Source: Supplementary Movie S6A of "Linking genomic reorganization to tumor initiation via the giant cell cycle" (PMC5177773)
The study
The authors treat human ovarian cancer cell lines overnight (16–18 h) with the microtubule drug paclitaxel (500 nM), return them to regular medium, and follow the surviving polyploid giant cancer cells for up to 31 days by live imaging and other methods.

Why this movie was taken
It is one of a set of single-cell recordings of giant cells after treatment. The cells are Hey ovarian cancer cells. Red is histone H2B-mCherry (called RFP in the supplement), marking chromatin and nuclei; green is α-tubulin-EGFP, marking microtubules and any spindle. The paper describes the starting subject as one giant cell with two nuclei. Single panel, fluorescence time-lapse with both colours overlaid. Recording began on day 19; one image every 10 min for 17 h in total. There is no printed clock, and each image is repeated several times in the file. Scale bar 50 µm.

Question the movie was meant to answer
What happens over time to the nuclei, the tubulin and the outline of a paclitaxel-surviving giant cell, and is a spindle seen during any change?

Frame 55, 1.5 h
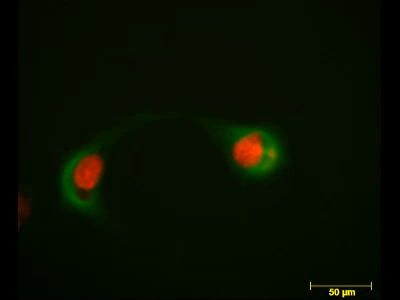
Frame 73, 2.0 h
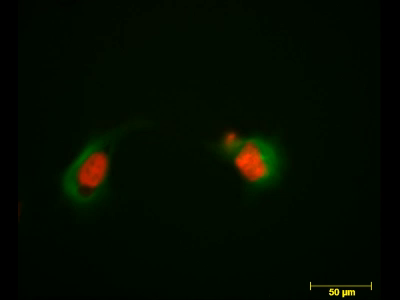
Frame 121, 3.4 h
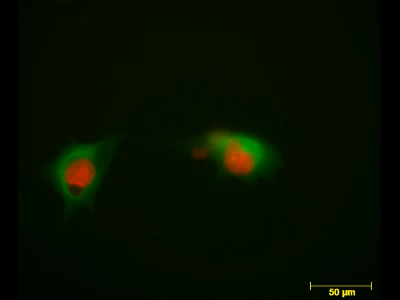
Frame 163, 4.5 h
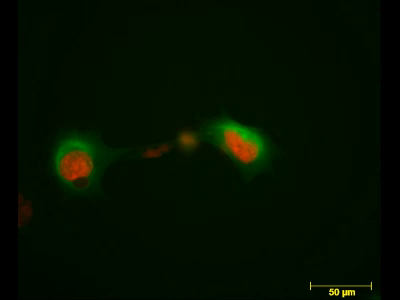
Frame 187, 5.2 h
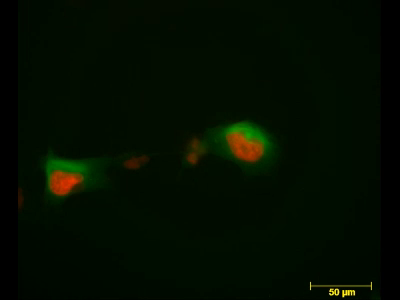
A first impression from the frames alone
The right-hand part sheds chromatin-containing bodies without a spindle, and they settle as several small cells with lobed nuclei. Seen: chromatin juts from the right-hand nucleus at 0.2-0.5 h. Separate H2B-positive bodies stand beside it from 2.0 h, leave along the strand by 4.5 h, and by about 6.4 h lie flat as three lobed, interphase-like groups plus one thin piece. The large nucleus stays uncondensed and no spindle appears. The background describes only one cell with two nuclei, so this output is unexplained. Established: nuclear budding is reported for giant cells, and engulfed cells can escape a host. Inference: budding, escape of inner cells, or departure of overlying cells would all look like this at 10-min widefield sampling.

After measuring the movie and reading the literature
Small cells leave giant cell; budding unproven
Several small cells with lobed nuclei come away from one half of a single drug-surviving giant cancer cell without a visible spindle, as the paper reports, but this recording cannot show whether they budded from its nucleus or were separate small cells lying on or inside it.

The deciding test, tracing labelled chromatin from the giant nucleus, cannot be run on these files. So the event is confirmed and the origin of the small cells is not.

What is seen, in one giant cell: a bright bar of H2B stands on the lower-right nuclear rim in the first half hour, lies within the nuclear outline from 0.7 to 1.2 h, and shows again at the right side. At 2.0 h bodies stand on the opposite side. They move out along the strand and by about 6 h lie flat as three lobed groups and one thin piece; two more appear later. The large nucleus never condenses and no spindle is seen. The paper's Figure 2e and the S6A legend show this same cell and call it budding, so the observation is not new.

Is it budding? In the sharper red version, S6B, against the left nucleus, the right nucleus held at 1.34, fell to 1.23 when bodies appeared and to 0.98 by the end, while bodies rose to 0.47. That later exchange fits budding, and equally fits overlapping cells sliding out of the outline. At first appearance the bodies gained about 0.18 while the nucleus lost about 0.035, but gamma, saturation and a focus change could produce this and I have no positive control. The bodies began out of the nuclear focal plane, and the early bulge and the bodies lie 33 um apart across one interval.

Tubulin label is suggestive. Of 16 small-nucleus measurements in S6A, 12 have a green-to-red ratio of 0.3 or less, against 0.42-0.78 in all 10 large-cell measurements; separated small cells in S3A (6 of 6) and S5A (3 of 3) are also low; one mitosis in untreated S1 passed the ratio on (0.98 to 0.89 and 0.91). Dim unrelated cells are present from the first frame in S1 and S5A. Against this, 4 of 16 small measurements are 0.34-0.74, dim and bright cells overlap in S1, and a bud with little cytoplasm could be dim. In S5A a yellow bulge can be followed from the nuclear pole along the cell, which favours budding there.

I put separate cells on or inside the giant cell at about 50% and nuclear budding at about 40%. Budding and cell-in-cell states are both claimed for giant cells. The reader's list of three alternatives stands; the word 'sheds' goes beyond the pixels.

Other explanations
1. Nuclear budding (the authors' reading), about 40%. For: rim bulge at 0.2-0.5 h; later loss from the right nucleus; S5A sequence; fixed-cell chromatin threads to small lamin-bounded nuclei in Fig. 4B. Against: bulge and bodies on opposite sides; unmatched gain at 2.0 h; low label in most separated cells. A bud with little cytoplasm may be dim in green, so this does not exclude it.
2. Release of inner cells, formed inside or engulfed (the 15% within the best explanation). For: cell-in-cell states are documented in giant ovarian cancer cells. Against: no membrane label, no vacuole seen. Not separable from overlying cells here.
3. Spindle division missed between images, under 3%: the large nucleus stays textured in the images viewed.
4. Focus artefact for the whole event, under 3%; it may explain the sudden appearance.
5. Dying debris, about 5%: the bodies spread, migrate and persist to 17 h.

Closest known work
Nearest: PMC5177773 (source, opened), the same event, already called budding. What is left as new is only the label, focus and intensity check that questions the origin.
PMC9957731 (opened in passages): live membrane and H2B imaging of giant ovarian cancer cells in organoids; a nuclear 'hot spot' extrudes chromatin and makes an intracellular cell, and entosis also occurs. Same kind of bulge; differs in having a membrane label and in the bud staying inside.
PMC8334289 (opened in passages): irradiated 4T1 giant cells yield small cells by 'neosis'; the authors allow budding or division; single-cell cloning excluded other cells. Different treatment and cell line.
PMC11394378, PMC4089188, PMC3858113 (abstracts only): budding or amitosis of giant cells is an established claim.
PMC9632905 (abstract only): chemotherapy-treated senescent tumour cells engulf neighbours; does not show release.

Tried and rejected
Whole-aperture red totals (TR/TL) swung between 0.5 and 1.6 with background offset and were useless; so an unthresholded test of label conservation failed. A first body count included halo and the left-edge nucleus; replaced by a check. Raw brightness over time was not used because both nuclei change together. Linking the early bulge to the departing bodies by position failed (33 um). The green-to-red ratio was first taken as a clean separator; the full list in a check shows overlap, so it is now only suggestive. No useful paper was found on release of inner cells after paclitaxel.

